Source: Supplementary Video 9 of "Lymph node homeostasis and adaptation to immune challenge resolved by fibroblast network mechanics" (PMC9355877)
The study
The authors ask how fibroblastic reticular cells (FRCs), which form a cellular network through mouse lymph nodes, contribute to tissue mechanics during immune challenge. One part tests whether CLEC-2, a dendritic-cell protein that binds podoplanin (PDPN) on FRCs, affects the FRC surface.

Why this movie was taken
It is part of an osmotic shock assay on an immortalised mouse FRC line with control PDPN expression. Cells were detached, left to settle for 30 min while still round, then placed in test solution and filmed by phase contrast (20x); there is no fluorescent marker. Left: pretreated with recombinant CLEC-2. Middle: no CLEC-2. Right: isotonic control, with osmolarity restored using mannitol. The caption does not name the solution in the left and middle panels; from the text it should be hypotonic (about 50 mOsm). Whether the right-hand cell received CLEC-2 is not stated. One frame every 30 s for 60 min; clock in seconds. Scale bar 10 µm.

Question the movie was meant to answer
Does the size of the cells change over time in each solution, and does CLEC-2 pretreatment make a difference?

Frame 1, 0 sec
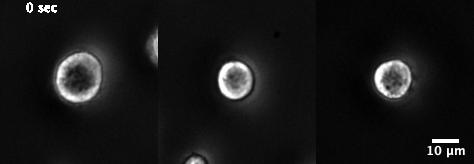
Each fibroblastic reticular cell (FRC) here is a detached sphere, enclosed by a water-permeable plasma membrane tethered to a contractile actomyosin cortex. Such cells usually store spare membrane in folds, small protrusions and caveolae. In hypotonic medium water enters within minutes, and the cell can expand only as far as membrane reserve, cortex and membrane-cortex tethers allow. Many cells then recover by releasing potassium, chloride and organic osmolytes (regulatory volume decrease). In other work, PDPN binds ezrin/moesin and promotes actomyosin contractility, and CLEC-2 weakens both (PMC10170195, PMC9792514), so pretreatment might change how the surface yields. Mannitol controls for osmolarity itself.

At the start all three cells are still round, with intact, strongly refractile bodies and no large blebs or spreading lamellae, so neither adhesion nor rupture is shaping them yet. Measured at the thin dark outline of the cell edge, the CLEC-2-treated cell is already larger, about 19 µm across against about 15 µm for the other two. That may be ordinary size variation, an effect of CLEC-2, or swelling that began before the clock started; one frame cannot separate these. Each cell is therefore best compared with its own starting size.

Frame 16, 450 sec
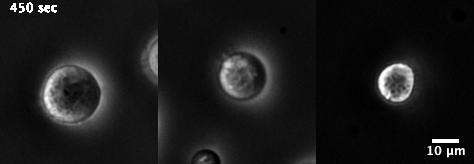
Water is entering both cells in the test solution, while the isotonic cell keeps its volume at about 15 µm, which points to osmolarity as the driver. The CLEC-2-treated cell grows from about 19 to 21 µm across and the untreated cell from about 15 to 17.5 µm, roughly 1.3-fold and 1.6-fold in volume. Neither grows in the first 30 sec and the treated cell barely changes before about 60 sec, which argues, weakly, against much swelling before the clock started. The treated cell then does most of its swelling by about 240 sec; the untreated cell rises more smoothly and slows. Neither reverses, so net volume recovery has not begun. Both bodies lose brightness, as expected when cytoplasm is diluted and its refractive index falls.

If they stay spherical, surface area has risen about 20-35%. Lipid bilayers stretch only about 3% before rupture (PMC2788708), so these cells are probably unfolding stored membrane, perhaps flattening caveolae. A small protrusion stands on the untreated cell from about 150 sec, and a fine thread leaves the treated cell's margin from about 300 sec; these could be membrane tags or tethers. Neither outline has ruptured.

CLEC-2 shows no proportional swelling advantage yet: the treated cell's larger size is mostly its starting size.

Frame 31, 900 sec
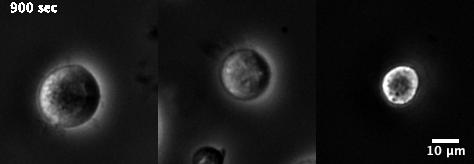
Both cells in the test solution are still taking in water, but much more slowly. The CLEC-2-treated FRC widens from about 21 to 22.5 µm and the untreated one from about 17.5 to 18.3 µm, each gaining perhaps 15-20% in volume, with little further growth after about 800 sec. The isotonic cell stays near 15 µm and bright. Neither swollen cell shrinks measurably, so there is still no net volume recovery. Material drifting across the treated cell obscures it for about three minutes, but it reappears whole, so that disturbance was not lysis.

The slowing needs refining from my first note: a cortex alone is probably too weak to balance so large an osmotic gradient. More likely, swelling- or tension-activated channels are leaking ions and organic osmolytes, reducing the drive for water entry. Surface area is now roughly 35-50% above the start, implying continued use of membrane reserve, possibly with added vesicle membrane. The untreated cell's small protrusion fades as the cell fills out and is no longer seen by 900 sec; it may have been drawn into the surface, or detached.

CLEC-2 still gives no proportional swelling advantage in this pair.

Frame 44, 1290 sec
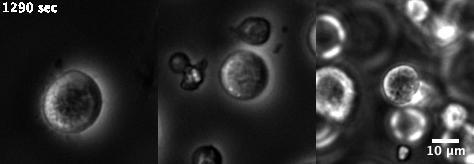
Both FRCs in the test solution pass their maximum and begin, slightly, to lose volume: osmolyte loss, with water following, now just outweighs water entry. The CLEC-2-treated cell holds near 22.5 µm until about 1050 sec and is about 22 µm now; the untreated one goes from about 18.3 to 17.8 µm, or roughly 5-8% less volume each. The untreated cell is also no longer dimming, which suits cytoplasm that has stopped diluting. Neither has lysed.

If the medium is near 50 mOsm, a cell that kept all its solutes should swell to roughly fourfold its isotonic volume. These reached only about 1.6- and 1.8-fold their first-frame volume. That gap suggests osmolyte loss, as proposed earlier, although any swelling before the clock started would also contribute. With volume no longer rising, little further membrane reserve need be recruited. Fine strands stand on the treated cell's margin at several points, latest along its upper edge, and could be membrane tethers or attached debris.

The isotonic FRC dims as other cells drift in, but it stays about 15 µm, so this is probably altered optics rather than cytoplasmic dilution. CLEC-2 still confers no greater proportional swelling in this pair.

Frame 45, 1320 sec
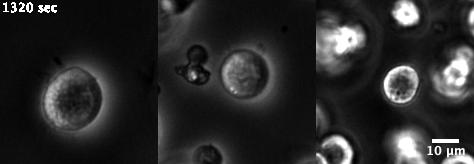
Both FRCs in the test solution remain just past their maximum: over these 30 seconds the CLEC-2-treated cell is near 22 µm and the untreated one near 17.8 µm. At the slow rate of loss seen since about 1080 sec, 30 seconds would remove only about 1% of the volume, too little to measure here. Neither has lysed. The treated cell's upper margin is slightly peaked, as it already was earlier, and the peak lies where fine strands have been standing on the surface. A strand or attached debris holding the membrane out would explain a peak that lasts better than a brief bleb would, though the frames cannot show what holds it.

The isotonic FRC regains its bright, continuous rim once the crowding cells drift away, while its diameter stays about 15 µm and its dark internal granules or vacuoles keep their arrangement. This supports the earlier reading that its dimming was optical, not cytoplasmic dilution.

Neighbours of the untreated and isotonic cells are displaced while those cells barely move, so they are probably weakly attached to the dish, though neither has begun to spread. CLEC-2 still gives no proportional swelling advantage.

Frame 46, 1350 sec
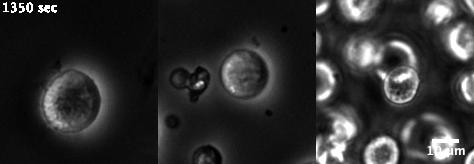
Neither FRC in the test solution changes volume measurably over these 30 seconds, as expected for a slow loss of about 1% per frame. The CLEC-2-treated cell is near 22 µm and the untreated one near 17.8 µm, both a little below their maxima, and neither has lysed. The treated cell's upper margin is still slightly peaked, with a dark speck beside it. A peak that keeps its place from frame to frame is weak evidence for a bleb, which in other cells expands and retracts; a tether or attached debris holding the membrane out fits better.

The isotonic FRC also keeps its size, about 15 µm, and its dark granules or vacuoles hold their positions. The bright band now crossing it is probably light from the loose neighbour overlapping its upper side, rather than a new internal structure. That neighbours drift past while this cell stays put again suggests weak attachment. CLEC-2 still gives no proportional swelling advantage in this pair.

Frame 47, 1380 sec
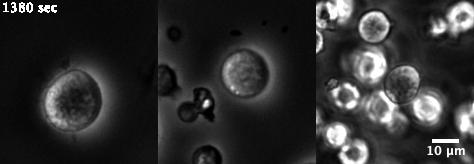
Both FRCs in the test solution remain slightly below their maximum volume, the CLEC-2-treated cell near 22 µm and the untreated one near 17.7 µm, without lysis; any loss in 30 seconds is too small to measure. The treated cell's upper margin keeps its slight peak, so whatever holds the membrane out there is still in place. A speck just outside the untreated cell's upper edge has moved away. It lay on a different part of the margin from the small protrusion seen during swelling, so it was probably passing debris rather than part of this cell.

The isotonic FRC dims again as a new set of neighbours crowds in, while its outline still reads about 15 µm. The bright band across it vanished when the overlapping neighbour left, confirming that it was not an internal structure, and a dark granule keeps its place. Dimming that reverses and returns with crowding again argues for optics rather than dilution. CLEC-2 still gives no proportional swelling advantage in this pair.

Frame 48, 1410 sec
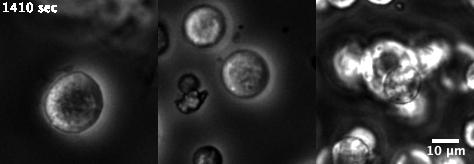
Both FRCs in the test solution stay round and intact, the CLEC-2-treated cell at about 21.5 µm and the untreated one at about 17.6 µm. Both are now clearly, if slightly, below their maxima of about 22.5 and 18.3 µm, so slow volume loss is probably continuing although no single 30-second step shows it.

A second intact, round cell, about 15-16 µm across, has drifted in beside the untreated FRC. It has been in the same solution, but its starting size is unknown, so its smaller diameter does not show that it swelled less. The untreated FRC barely moves as it arrives, which again fits weak attachment.

The isotonic FRC also keeps its volume as far as can be judged. Its thin outline can be followed through the overlapping neighbours and is in the same place. The large bright ring around its upper side is probably a floating, out-of-focus cell, and the new bright patches inside are its overlapping light, so neither indicates swelling, fusion or blebbing. CLEC-2 still gives no proportional swelling advantage in this pair.

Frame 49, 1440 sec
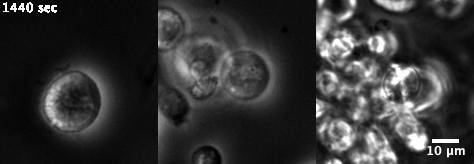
Both FRCs in the test solution continue slightly below their maxima, the CLEC-2-treated cell at about 21.5 µm and the untreated one at about 17.6 µm, with no change that 30 seconds could resolve.

The untreated cell has dimmed inside, and that needs care, because cytoplasm leaking through a ruptured membrane would also make it paler. Its outline is still sharp and round, its size is unchanged and small granules remain visible, while other cells, one out of focus, have crowded against it. Altered optics is therefore more likely than lysis; brightness returning once they leave would support that.

The isotonic FRC remains in place, its outline just traceable, although a denser crowd of cells now surrounds it. The bright patches within its outline have completely rearranged in 30 seconds, supporting the view that they are overlapping light. Its fixed position again fits weak attachment. CLEC-2 still gives no proportional swelling advantage in this pair.

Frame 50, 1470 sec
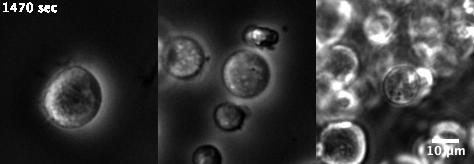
Both FRCs in the test solution stay intact and slightly below their maxima, the CLEC-2-treated cell at about 21.5 µm and the untreated one at about 17.4 µm, in line with a slow net loss of water.

The untreated cell has regained its internal brightness now that the crowding cells have moved off, and its outline and granules are intact. Cytoplasm lost through a rupture would be unlikely to return in 30 seconds, so this supports the optical explanation over lysis. Its neighbours separated without visibly deforming it or leaving visible tethers, so they had probably formed no firm adhesions to it.

The treated cell shifts by only 1-2 µm, and its upper margin keeps its slight peak with a fine strand beside it, more like a held-out membrane than a passing bleb.

The isotonic FRC emerges from the crowd still about 15 µm across, with dark granules visible; the remaining bright patch lies where a neighbour overlaps it. CLEC-2 still gives no proportional swelling advantage in this pair.

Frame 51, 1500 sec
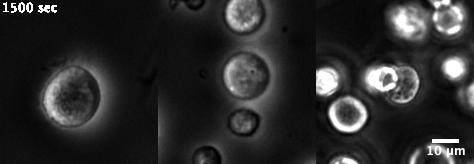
Both FRCs in the test solution are intact, the CLEC-2-treated cell at about 21.5 µm and the untreated one at about 17.3 µm. The untreated cell has now lost about 1 µm of width since its maximum, roughly 15% of its volume, so slow recovery is under way even though 30 seconds shows no step. It keeps its outline, position and dark granule while its loose neighbours rearrange around it, again consistent with weak attachment and an intact membrane.

The isotonic FRC also holds at about 15 µm, and a dark granule in its lower part has not moved, so it is the same cell and has not swollen. Most of the crowd has gone, yet its interior stays pale and its rim thin, while nearby round cells are strongly refractile. One bright neighbour still overlaps it and may be altering its contrast, but crowding now explains the dimming less well than I argued. Some loss of cytoplasmic contents at constant volume is possible; its appearance once that neighbour leaves will be the test.

CLEC-2 still gives no proportional swelling advantage in this pair.

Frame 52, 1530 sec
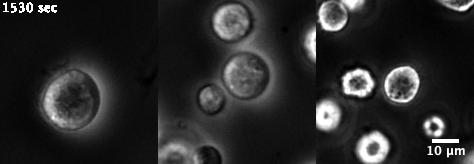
The isotonic FRC passes the test set in the last note. With the overlapping neighbour gone, it has a bright, continuous rim again, the dark granules in its lower part are still there, and it remains about 15 µm across. Lost cytoplasm would be unlikely to return in 30 seconds, so my suggestion that it might be losing contents now looks wrong; overlapping light explains the pallor better.

A smaller, loose isotonic neighbour has a scalloped outline. Small blebs or folds would give that shape, and would be one visible form of spare membrane. The two swollen FRCs are smoother by contrast, as expected if such reserve has been drawn out, but this is a different cell and may simply be blebbing or unhealthy.

Both FRCs in the test solution are intact, the CLEC-2-treated cell at about 21.4 µm and the untreated one at about 17.2 µm, each some 15% below its maximum volume, which fits slow continued loss. CLEC-2 still gives no proportional swelling advantage in this pair.

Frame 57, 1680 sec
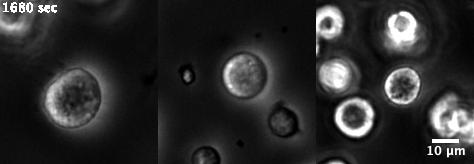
Both FRCs in the test solution keep losing volume slowly and remain intact. The CLEC-2-treated cell is about 21.1 µm across and the untreated one about 17.0 µm, against about 22.5 and 18.3 µm at 900 sec, so each has given up roughly 20% of its peak volume. The untreated cell has also brightened inside over recent minutes, as concentrating cytoplasm would, and that could not come from leakage through a rupture. Continued osmolyte release, with water following, would produce this.

The isotonic FRC stays about 15 µm, with its granules in place. Its rim brightens whenever it is alone and its interior alters only when a neighbour overlaps it, so the optical explanation holds.

A pale, pointed cell beside the untreated FRC may be damaged or lysed. A lumpy cell also passes through the isotonic field, so poor condition need not reflect hypotonic shock; handling during detachment could cause it. CLEC-2 still gives no proportional swelling advantage in this pair.

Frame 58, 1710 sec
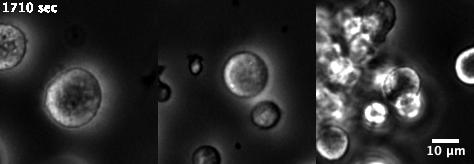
The swollen FRCs show no further volume change that 30 seconds could resolve: the CLEC-2-treated cell is at about 21 µm and the untreated one at about 17 µm, consistent with their slow recovery. An intact neighbour about 17 µm across enters the treated field. It matches the untreated FRC in size, a reminder that absolute size cannot reveal a CLEC-2 effect without each cell's starting diameter.

The smaller cell beside the untreated FRC is now round and brighter inside. If it is the same cell, my suggestion of lysis was probably wrong, and its point was likely attached debris or a transient protrusion.

A clump of irregular cells has drifted into the isotonic field, perhaps held together by cell-cell adhesion or by DNA from dead cells. The isotonic FRC's visible upper outline is unchanged and in the same place, so its uneven interior is probably overlapping light.

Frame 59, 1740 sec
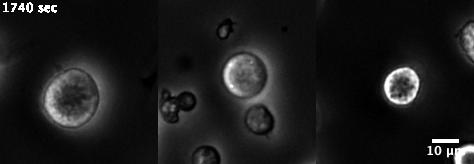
The isotonic FRC has kept its place and size through the crowding. With the clump gone, it shows a complete bright rim and a dark granule low in the cell, and it measures just under 15 µm across, so its uneven interior was overlapping light. The clump left without carrying it off, so any adhesion between them was weaker than whatever holds this cell in place, probably a slight attachment to the dish.

Both FRCs in the test solution stay round and intact, the CLEC-2-treated cell at about 20.9 µm and the untreated one at about 16.9 µm. Thirty seconds is too short to resolve the slow recovery, but both lie on the same steady decline.

The untreated cell's smaller neighbour is slightly angular again, with tiny points on its lower edge, but its outline is closed and its interior granular. A rotating cell carrying debris, or short-lived protrusions, would explain this better than lysis. CLEC-2 still gives no proportional swelling advantage in this pair.

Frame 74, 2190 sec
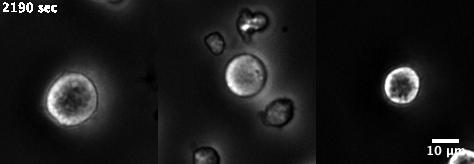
Both FRCs in the test solution are shrinking steadily, so slow volume recovery is now well supported. The CLEC-2-treated cell narrows from about 20.9 to 19.8 µm across, somewhat faster after about 1980 sec, and the untreated cell from about 16.9 to 16.1 µm, each losing roughly 15% of its volume.

Sustained potassium, chloride and organic osmolyte efflux, with water following, would explain this. Both outlines stay closed and both bodies brighten as they shrink, which suits cytoplasm growing denser and would not follow from leakage through a rupture. The isotonic FRC changes only from about 14.9 to 14.7 µm and does not brighten, arguing against a shared focus or scaling change as the main cause.

Excess membrane must now be refolded or internalised, though no large blebs appear. The treated cell's upper peak flattens as it shrinks. Each swollen cell is down about a third in volume since 900 sec, so this pair shows no clear CLEC-2 difference in recovery.

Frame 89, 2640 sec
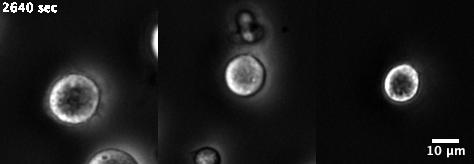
Volume loss in both swollen FRCs is tapering off. The CLEC-2-treated cell narrows from about 19.8 to 19.4 µm across and the untreated cell from about 16.1 to 15.8 µm, each losing only about 5% of its volume, with little change in the untreated cell after about 2400 sec. The isotonic FRC is near 14.7 µm.

The treated cell is now back at its first-frame size, while the untreated cell is still about 15-17% above its own in volume. If the bath is still near 50 mOsm, that requires losing most of their small osmolytes, so a general ion leak could contribute alongside regulated channels. The closed outlines and restored brightness still argue against gross rupture.

Apparent surface area is down about 25% from its peak in both cells. Without large blebs, the excess is probably folded finely or endocytosed; specks persisting beside the treated cell's edge could be membrane tethers or debris.

Both cells are down roughly 35% from peak volume, so CLEC-2 shows no clear effect on proportional recovery. The treated cell sits nearer its starting size because it swelled proportionally less.

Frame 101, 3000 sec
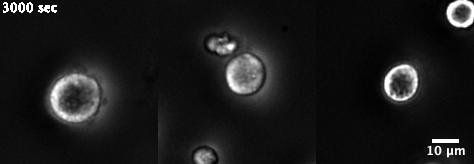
Volume loss has stopped in both FRCs in the test solution. The CLEC-2-treated cell stays at 19.4 µm across and the untreated one near 15.8 µm, the same within error over these six minutes, so osmolyte efflux has probably slowed until water movement balances again. The treated cell has settled at its first-frame size, within error, and the untreated one about 15% above its own in volume, so recovery is complete or nearly so in one and partial in the other. The isotonic FRC is near 14.6 µm; it has itself drifted down by roughly 0.6 µm since the start, so slow water loss unrelated to hypotonic swelling may add a little to the recovery.

The treated cell carries fine projections along its upper and outer margin throughout, while loose debris drifts past. That persistence makes fixed membrane tethers, retraction fibres or filopodia more likely than passing debris, and they could store some surplus membrane. The untreated cell lacks them, but one pair cannot assign this to CLEC-2.

A lobed body keeps changing shape beside the untreated cell, probably a dying, blebbing cell or tumbling clump. It does not visibly deform the FRC.

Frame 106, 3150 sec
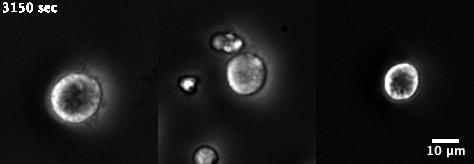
The swollen FRCs' volume stays level: the CLEC-2-treated cell is near 19.4 µm across and the untreated one near 15.8 µm, with no trend over these two and a half minutes. Water entry and loss therefore seem balanced again, probably at a much lower osmolyte content than at the start. Both outlines stay closed, so the surplus membrane must still be held in folds too fine to see or already internalised. The treated cell keeps fine material along its outer margin, though one speck there fades, so some of it may be debris rather than fixed projections.

Beside the untreated cell, the lobed body separates into a pale, rounded lobe and a granular one and pivots, but stays close while other debris drifts in. That fits a blebbing, dying cell loosely tethered there, or two attached cells tumbling.

Clumped cells sweep past the isotonic FRC without carrying it off; it keeps its size and dark granules. CLEC-2 still shows no clear effect in this pair.

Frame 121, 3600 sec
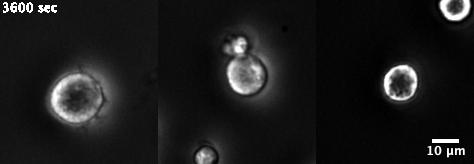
Both FRCs in the test solution end the hour at their reduced volume: the CLEC-2-treated cell is about 19.5 µm across and the untreated one about 15.5-15.8 µm, with no clear change. Water entry and loss remain roughly balanced. The isotonic FRC ends near 14.5 µm, about 13-16% below its first-frame volume after a slow, steady decline.

The treated cell's fine projections become more distinct from about 3330 sec and keep their places as debris passes, and by the end its outer margin is drawn to a point where one of them leaves the surface. My last note probably gave debris too much weight: tethers, retraction fibres or early filopodia under tension now fit better, perhaps as weak adhesion begins, though focus could also sharpen them.

The lobed body settles against the untreated cell's upper edge by about 3330 sec and stays there, its lobes rearranging. That suggests a sticky dying cell or clump, with no clear damage to the FRC.

Overall, low osmolarity probably drove swelling, followed by recovery that was full within error in the treated cell and partial in the untreated one. CLEC-2 gave no proportional swelling advantage here, but one pair with unequal starting sizes cannot settle its effect.

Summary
Detached FRCs behave as osmotic spheres. Water crosses the membrane, membrane reserve permits expansion, and osmolyte content sets the volume that lasts. Measured at the dark cell outline throughout, the CLEC-2-treated cell swelled from about 19.3 to 21.2 µm and the untreated one from about 15 to 17.5 µm by 450 sec. Swelling slowed to maxima near 22.5 and 18.3 µm at about 800-1050 sec, roughly 1.6- and 1.8-fold in volume. There was no lasting plateau: both began to shrink slowly after about 1080 sec, were about 20% below peak volume by 1680 sec, and levelled off by about 2400-2650 sec, about 35% below peak. The treated cell ended at 19.5 µm, its first-frame size within error; the untreated one ended at 15.5-15.8 µm, about 15% above its own in volume. Both dimmed as they swelled and brightened as they shrank, as expected if cytoplasm was diluted and then concentrated with its contents retained. Osmolyte loss followed by water probably drove this recovery, though ion flux was not measured. Neither cell ruptured or formed large blebs; in the paper's pure-water movie, by contrast, a bursting FRC collapses into dark debris between frames. The isotonic cell did not swell but drifted from about 15.2 to 14.5 µm, 13-16% in volume. Its dimming around 1290-1500 sec reversed when overlapping neighbours left, so it was optical.

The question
The movie answers this partly. Size over time is clear for these three cells: both test-solution cells swell (0 versus 450 and 900 sec) and shrink back (1290 versus 2190 and 2640 sec), while the isotonic cell shrinks slightly, so low osmolarity is the likely driver of swelling. A CLEC-2-free control FRC in hypotonic medium, in the paper's next movie, swells and recovers similarly. The CLEC-2 effect is not resolved. The treated cell is larger throughout but began larger; proportionally it swelled somewhat less, and both lost about the same fraction of peak volume. Neither grew in the first 30 sec, which argues weakly against a distorted baseline. One cell per condition, and an isotonic cell of unstated CLEC-2 status, can neither show nor exclude an effect.

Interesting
1. Volume recovers by about 35% from peak in both cells, fully in the treated one and short of the start in the untreated one. A small, partly cropped neighbour of the untreated cell also looks larger at 1350 sec than at 3600 sec. Regulated anion channels or a limited leak could explain this; slow shrinkage of the isotonic cell, perhaps from evaporation or handling, may contribute a little. Confidence is high for shrinkage, low for mechanism. Test with LRRC8A knockout or channel blockers, plus a viability dye and bath osmolarity measurements.

2. Apparent surface area rises about 35-50% without visible rupture, far beyond the roughly 3% a bilayer tolerates (PMC2788708). Unfolded membrane, caveolae or added vesicles could supply it. Confidence is moderate that reserve is used, low about its source. Test with electron microscopy, cavin-1 loss, exocytosis inhibition and membrane-tension probes.

3. Fine strands stand on the treated cell at intervals from about 300 sec. Its upper margin is peaked near strands for much of the decline, and after about 3330 sec its outer margin is drawn out at a distinct projection. They could be tethers, retraction fibres or filopodia storing surplus membrane or starting adhesion. Confidence is moderate that they are cellular, very low for a link to CLEC-2. Test with membrane and actin labels across many cells, with and without CLEC-2 and PDPN.

